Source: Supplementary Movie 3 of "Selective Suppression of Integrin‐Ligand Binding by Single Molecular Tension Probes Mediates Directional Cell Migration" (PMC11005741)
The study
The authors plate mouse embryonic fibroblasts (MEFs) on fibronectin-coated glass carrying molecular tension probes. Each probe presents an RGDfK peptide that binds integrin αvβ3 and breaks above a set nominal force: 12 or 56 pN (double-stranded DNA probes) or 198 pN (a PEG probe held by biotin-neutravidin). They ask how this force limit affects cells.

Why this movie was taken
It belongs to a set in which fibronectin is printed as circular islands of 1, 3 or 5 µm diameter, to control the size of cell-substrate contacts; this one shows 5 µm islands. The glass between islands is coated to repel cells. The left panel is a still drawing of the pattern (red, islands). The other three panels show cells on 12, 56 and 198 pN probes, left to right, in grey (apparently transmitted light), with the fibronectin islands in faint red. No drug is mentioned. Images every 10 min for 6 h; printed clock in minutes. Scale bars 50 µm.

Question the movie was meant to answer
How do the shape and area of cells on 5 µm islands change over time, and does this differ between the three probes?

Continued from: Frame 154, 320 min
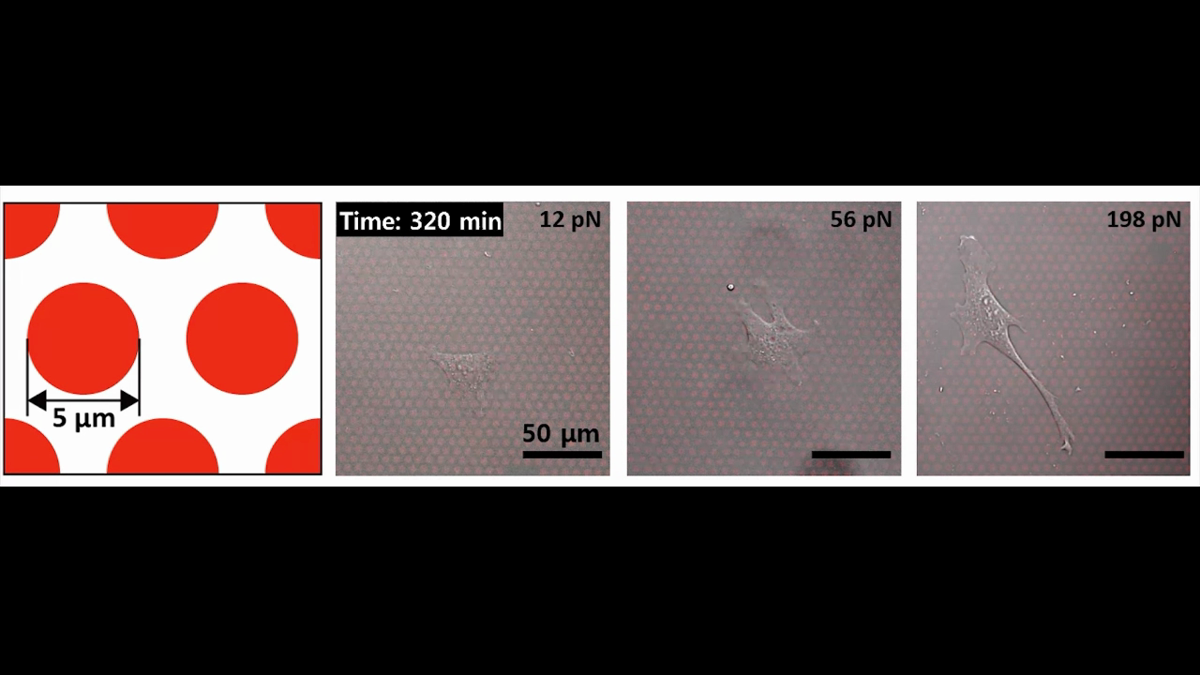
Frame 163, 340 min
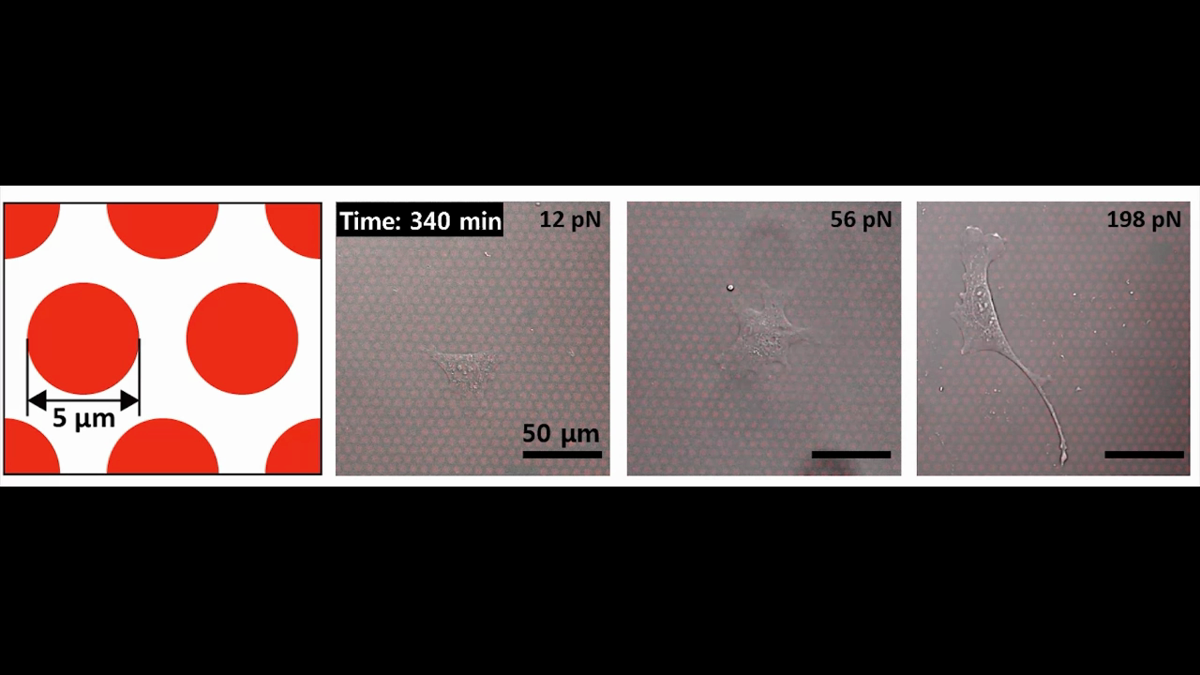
The 198 pN fibroblast is stretching from both ends while its flank tightens. Its upper lamella broadens by 330 min and by 340 min is a two-cornered fan, probably spread by actin polymerisation across several islands. The flank spur has been absorbed into one long, smooth inward edge, as expected if actomyosin now pulls between distant anchors, although the opposite flank keeps a corner. The slender lower arm also reaches several micrometres further out, so calling it an attached tail was too simple: this end still advances.

The 56 pN cell fills the deep notch between its upper arms with granular body, while its lower process disappears. Thin corners appear on the other side of its lower margin, and the side arm gains a second corner, so its support is again shifting rather than shrinking overall.

The 12 pN panel repeats the 320 min picture, so whether the drawn-in corners were extended again cannot be told.

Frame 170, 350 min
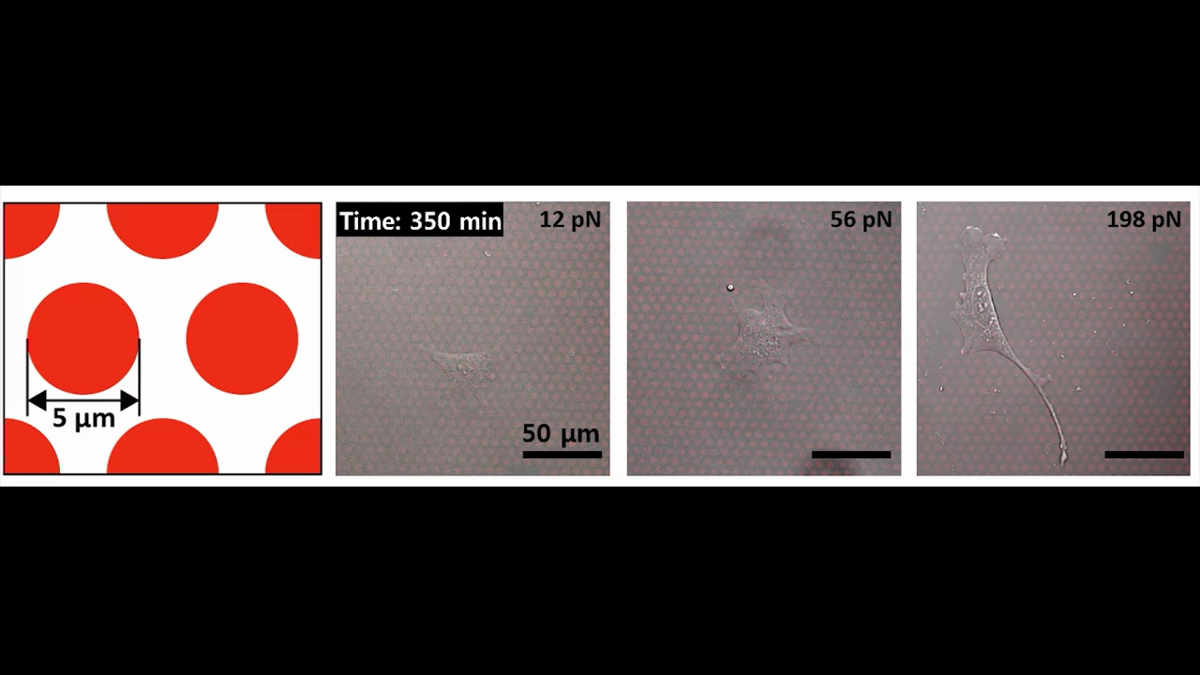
No new biological state is shown in this last interval. The clock advances to 350 min, but the 56 and 198 pN panels hold the pictures already on screen at 340 min, and the 12 pN panel shows its 320 min picture once more with lower contrast. The fading of the 12 pN cell's lower body, together with the islands, is therefore not retraction, and its narrowed span is the last state recorded.

The cells should be read as they stood in those last pictures: the 12 pN cell with its arc drawn in, the 56 pN cell as a many-cornered shape around a granular body, and the 198 pN cell with a two-cornered upper fan, a taut flank and a long lower arm. The stillness cannot be credited to a balance of adhesion and contraction, nor to the stronger probe.

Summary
Each fibroblast spreads by pushing out membrane, probably by actin polymerisation, attaching where integrins find ligand, and pulling in the edge between attachments, probably by myosin II. On islands this gives pointed corners joined by concave edges; adhesions, forces and probe rupture were not imaged. The 56 pN cell starts round, about 20 µm across, shows a thin margin by 30-50 min, becomes angular by 120 min, then keeps exchanging corners around a nearly stationary body. The 198 pN cell starts as a ragged, partly spread cell, becomes a star by 120 min, shifts toward one long axis from 200 min while a flank front reopens at 220-260 min, and ends about 160 µm long with an upper fan and a slender lower arm. The 12 pN panel shows a new cell picture only about every 30 min, each repeated until the next, so its apparent calm is partly the display. In those pictures the cell draws out two corners by 30 min, has a smooth arc between them by 80 min, creeps over 10 µm toward it by 230 min, repeatedly extends and loses processes on the other side, and is drawn in at 320 min. Turnover of corners, more than steady outward growth, shapes the cells.

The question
Partly answered. At 12 pN the cell stays small and arc-edged (80, 170, 260 and 320 min); traced outlines give roughly 600 µm² at the start, 900 µm² from 80 to 290 min and less at 320 min. At 56 pN it goes from round, about 300 µm², to a changing star of roughly 1,250-1,450 µm² (0, 140, 300 and 350 min), most of it gained by about 50 min. At 198 pN it goes from ragged to star to strongly elongated (0, 120, 260 and 350 min): area rises from about 1,500 to 2,200 µm² by 120 min and roughly 3,000 µm² at the end, while length grows about threefold. Areas at 12 and 56 pN are approximate because thin margins are faint. The order fits more spreading at higher force limits, but one cell per probe and unequal starting stages prevent crediting force. In the companion movie on 3 µm islands the 12 pN cell grows the longest arms, about 100 µm end to end, so single cells do not follow a fixed order.

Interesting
First, the 12 pN cell shows an arc spanning several islands in picture after picture from 80 to 290 min. In another movie of this paper, on fluorescent probes, the 12 pN probe signal is lost across the whole cell footprint, whereas at 56 and 198 pN it is lost in patches and streaks near the cell edge. In other cells, integrin tension in focal adhesions exceeds 54 pN and tethers near 40 pN do not support stable adhesion [PMC5109487]. Load may therefore be shared among many bonds or carried by α5β1 on any exposed fibronectin. The recurrence is fairly certain, the cause is not. Blocking each integrin while imaging paxillin, myosin and probe rupture would test this.

Second, the 198 pN cell elongates from both ends: its body moves toward the upper end by 320 min, yet its lower arm also advances by 340 min. It may have two competing fronts, or a tail that fails to detach. The elongation is clear; the mechanism is a guess. Tracking many cells with actin and adhesion markers, with and without myosin inhibition, would separate these.

Third, the 56 pN body carries open rings spaced roughly like the islands (180 and 260 min). They could be membrane shaped by the pattern, or vacuoles. I have low confidence; membrane dye, confocal sections and altered island spacing would tell.

